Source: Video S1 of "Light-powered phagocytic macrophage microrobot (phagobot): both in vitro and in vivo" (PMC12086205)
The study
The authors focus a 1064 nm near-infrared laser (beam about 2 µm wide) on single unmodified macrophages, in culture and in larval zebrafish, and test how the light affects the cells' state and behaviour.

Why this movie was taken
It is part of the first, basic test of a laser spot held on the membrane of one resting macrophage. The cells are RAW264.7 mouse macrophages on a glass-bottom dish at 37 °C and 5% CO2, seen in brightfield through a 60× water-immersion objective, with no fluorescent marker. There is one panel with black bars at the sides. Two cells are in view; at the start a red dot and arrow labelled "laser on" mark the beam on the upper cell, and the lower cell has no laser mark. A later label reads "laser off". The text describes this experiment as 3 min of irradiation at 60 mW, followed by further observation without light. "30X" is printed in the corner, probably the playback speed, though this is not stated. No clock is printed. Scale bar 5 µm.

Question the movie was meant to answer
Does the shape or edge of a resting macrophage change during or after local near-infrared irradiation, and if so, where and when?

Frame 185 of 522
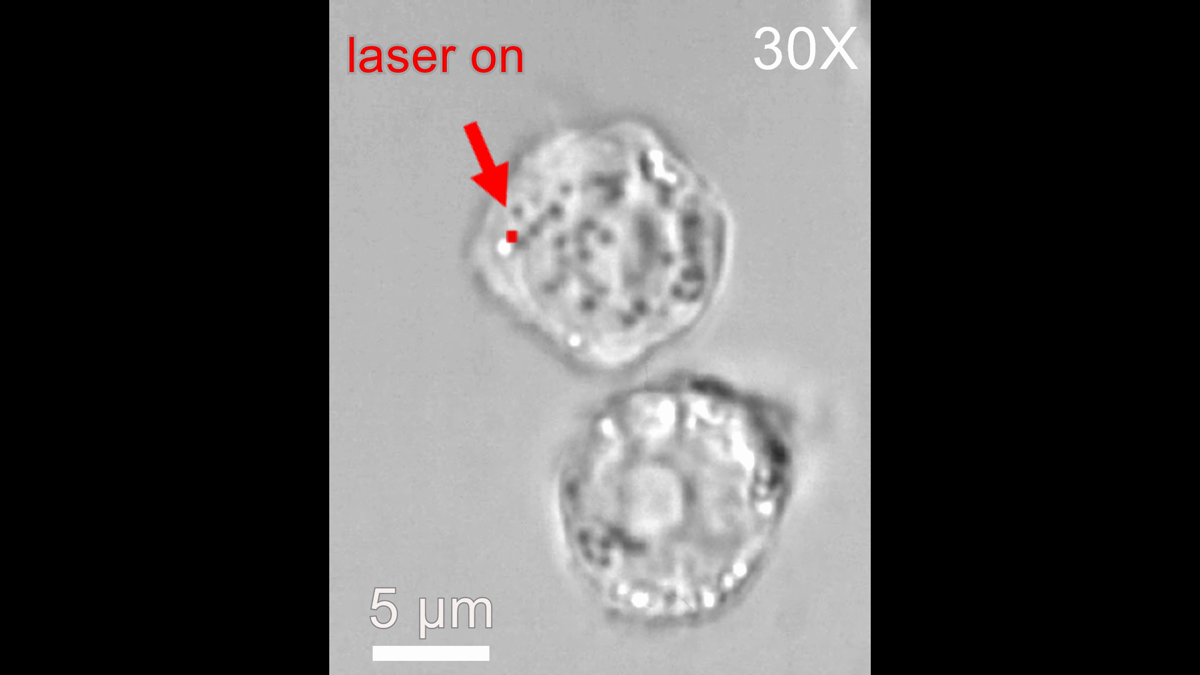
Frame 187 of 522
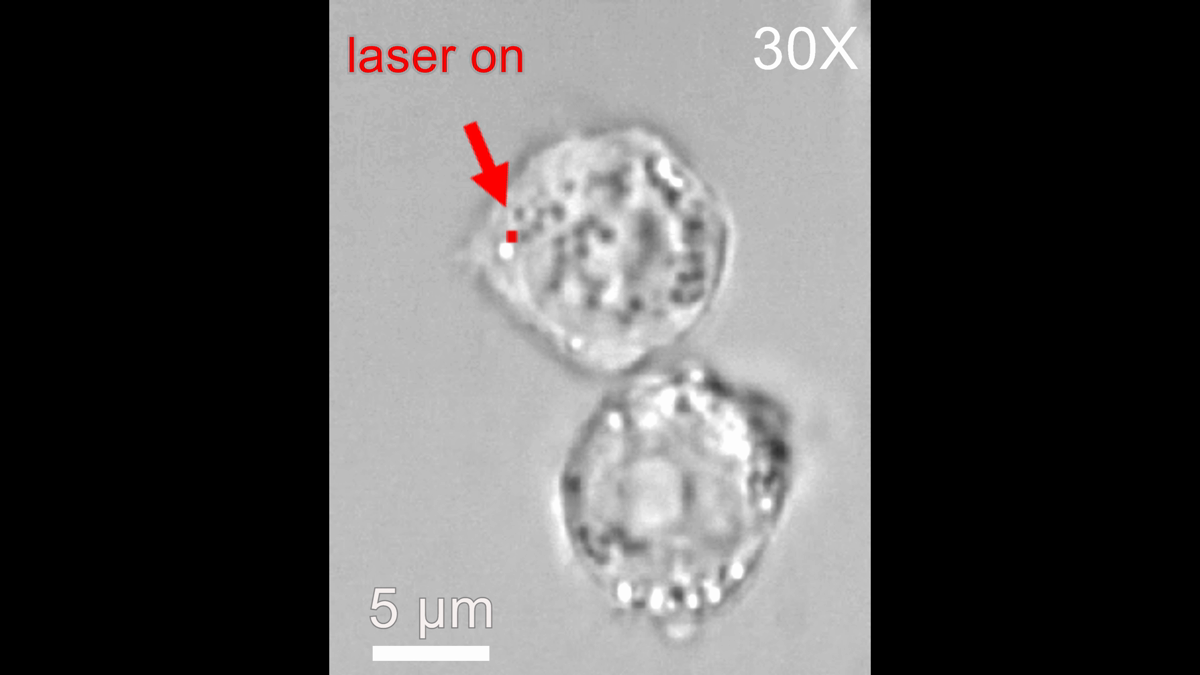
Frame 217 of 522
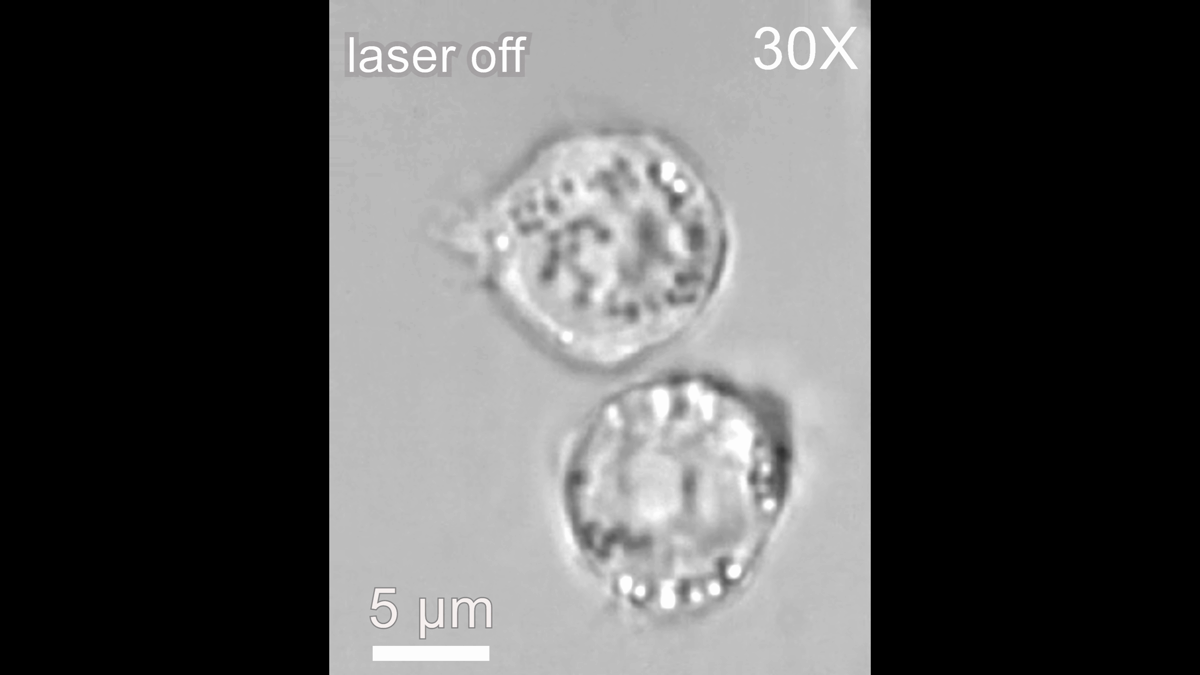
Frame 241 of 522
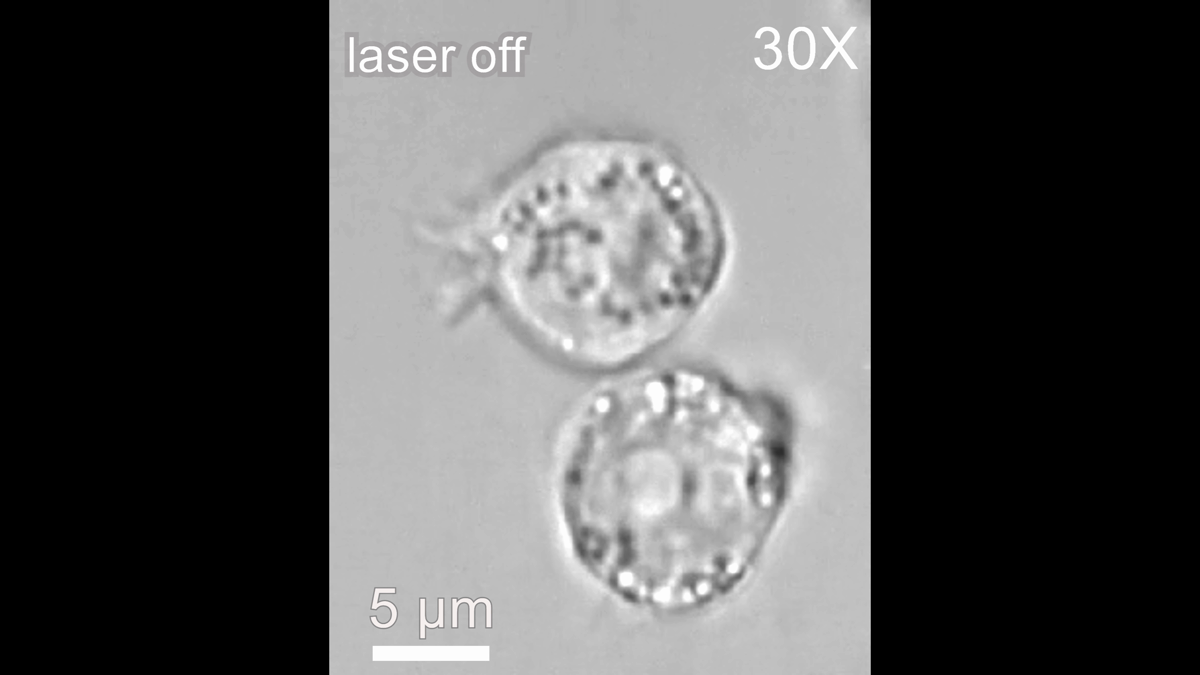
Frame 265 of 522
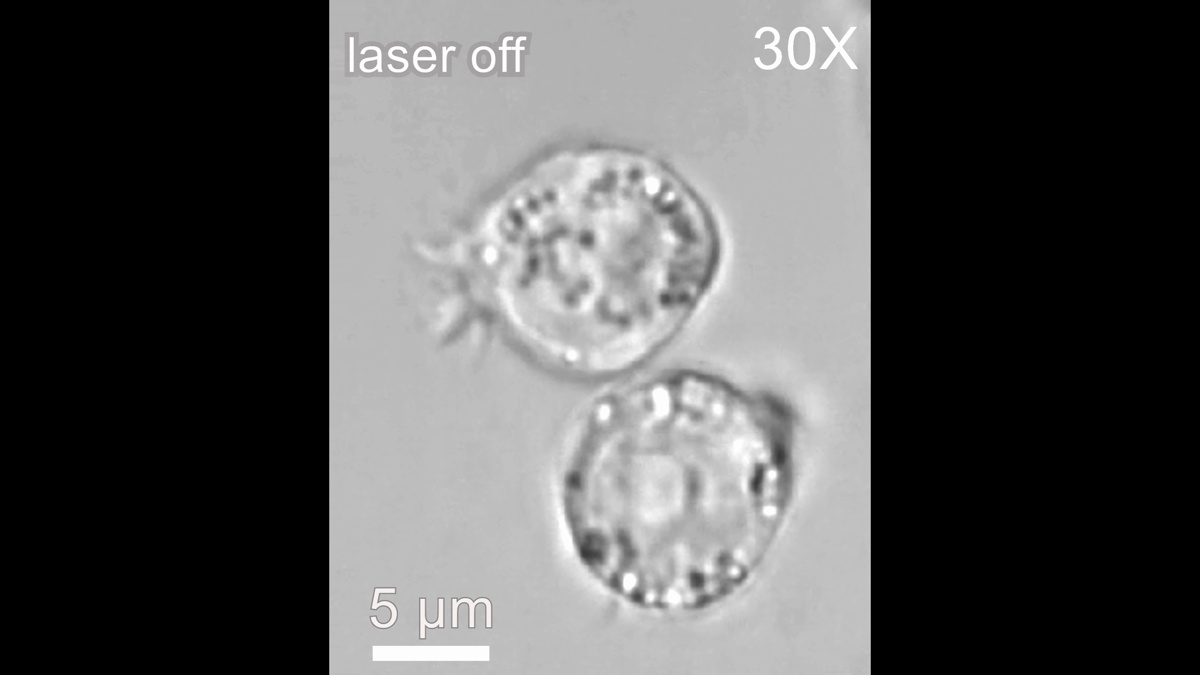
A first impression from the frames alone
Protrusion at the lit margin starts late, then lengthens and multiplies without light. Seen: the lit margin makes no thin process through most of the laser-on period. A pointed wisp is present at 187, forks by 217, and a second and then further fingers appear beside it by 241-265, all after the laser-off label. Established: Rac/Cdc42-Arp2/3 activity can sustain itself by positive feedback, whereas heating at a focused spot fades within seconds. Inference: the light may act as a trigger for a persistent cortical state and not as a continuous driver. New neighbouring sites fit lateral spread better than one pulled tether. The onset follows held frames, so the true lag is uncertain.

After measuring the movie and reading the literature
Laser-lit cell makes more fingers after light
One laser-lit macrophage grows a cluster of thin fingers near the lit spot while its unlit neighbour does not; the paper already counts this and says it continues after the light, but its figure and movie disagree on when the light went off.

None of the tests that would show cause or mechanism (sham beam, many cells, time-stamped frames, actin or GTPase probes) can be run on these files. What follows rests on 1 irradiated and 1 unlit cell.

The finger cluster is real. From the bright granule at the lit margin, the farthest connected tip lies about 2.2 µm away in laser-on frames, then 2.5, 3.0 and 3.7 µm in successive bins to frame 241; the neighbour's measured edge hardly moves over that time. By eye, a wisp at 186 becomes a fork with a second process by 200-217 and several fingers by 257. The neighbour blebs briefly and changes shape but makes no cluster.

Growth "without light" is weaker. The wisp is present at 186-187, while the label still says "laser on". Frames 173-183 are frozen and the next jump is the second largest in the movie, so time is missing at onset; sharpness is steady, so refocusing is unlikely. The margin already bore a pointed veil facing the beam.

The paper's figure also contradicts the movie. Fig. 1bII, stamped "3 min, Laser on", matches frame ~226, labelled "laser off", by its granules and a drifting speck. So growth between 188 and ~226 cannot safely be called dark growth. After that, measured length plateaus: 3.8 µm to 279 and 3.6 to 345. A later rise to 4.8 coincides with erratic detection and a control shift, and it returns to 3.7. Dark lengthening is therefore not established here; a rise in number is supported by later frames and the paper's count.

Other movies cannot test this: 0 of 3 opened have a dark phase after a first irradiation. Fig. S3a gives one more 60 mW cell, with few processes at 3 min and clear ones at 10 and 30 min, some away from the beam.

The central claim is published. The text says pseudopod number rose for 7 min after laser-off, Fig. 1c plots 2 at 3 min and 5 by 7 min with control 0, and the supplement repeats it. What the first reader adds is a self-sustaining Rac/Cdc42 state, which nothing here tests. Mitochondrial potential and ROS also keep rising in the dark, so slow downstream signalling explains persistence at least as well. Several diverging fingers do argue against one pulled tether.

Verdict: observation partly confirmed, mechanism undecided, already in the source paper. The useful by-product is a caution against computing any lag from the "laser off" label.

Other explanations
1. Slow downstream signalling (Ca2+ to mitochondria/ROS), no cortical bistability. For: pooled signals keep rising in the dark; top-of-cell processes in Fig. S3a. Against: fingers in the movie stay near the lit side. About 0.45 as main source of persistence; self-sustaining cortex about 0.1-0.2; the rest undecided.
2. Mislabelled timing: the apparent dark growth between 188 and ~226 was under light. For: Fig. 1bII equals frame ~226 but says "Laser on"; Fig. 1c puts pseudopods 1 and 2 at 2 and 3 min, laser-on; length plateaus from ~226. Against: Fig. 1c still rises from 2 to 5 by 7 min. About 0.7 for that stretch; it does not explain the later number.
3. Spontaneous protrusion from a pre-existing veil. For: beak and veil at frame 81; 1 lit cell only. Against: none on the 1 control cell; Fig. S3a. About 0.35.
4. Optical trapping pulling a tether. For: the paper steers processes with the beam. Against: several diverging fingers outside the spot. About 0.07; slightly higher for the first wisp if the beam was still on.
5. Fingers present but out of focus before 185. For: held frames and jump. Against: steady sharpness; wisp starts short and lengthens. About 0.1.

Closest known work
Nearest paper opened: PMC12086205, the source (passages, figures, supplement). Same cell, same result, already counted; it attributes it to optothermal Ca2+/mitochondria/ROS signalling. What is left as new: no biological result, only the untested cortical-state idea and the labelling conflict.
Seen as search abstracts only, not opened: PMC10553818 (optogenetic PI3K in HL-60 cells, local negative feedback on Rac; different cell and stimulus); PMC6413885 (excitable networks and cortical waves set protrusions; no laser); PMC2034605 (optical tweezers measuring filopodial and lamellipodial force).
Six searches showed no independent report in their result lists; this is a thin search, not proof of absence.

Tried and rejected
Thin-structure area (mask minus opened mask): showed no rise at the lit margin, but overlays show it removed the veil and mis-cut the cell in laser-on frames; not used (a check gave no output). Automatic dark-speck search locked mostly onto the cell edge, so the speck was read by eye. Edge reach after ~frame 330 is erratic. Absolute timing from "30X": frame rate unavailable, and figure times do not map evenly (0-3 min is frames 80 to 226, about 146 frames; 3-10 min is only about 100 if panel III is frame ~325, a visual match), so no lag in seconds is given. Focus as cause of onset: sharpness did not change.

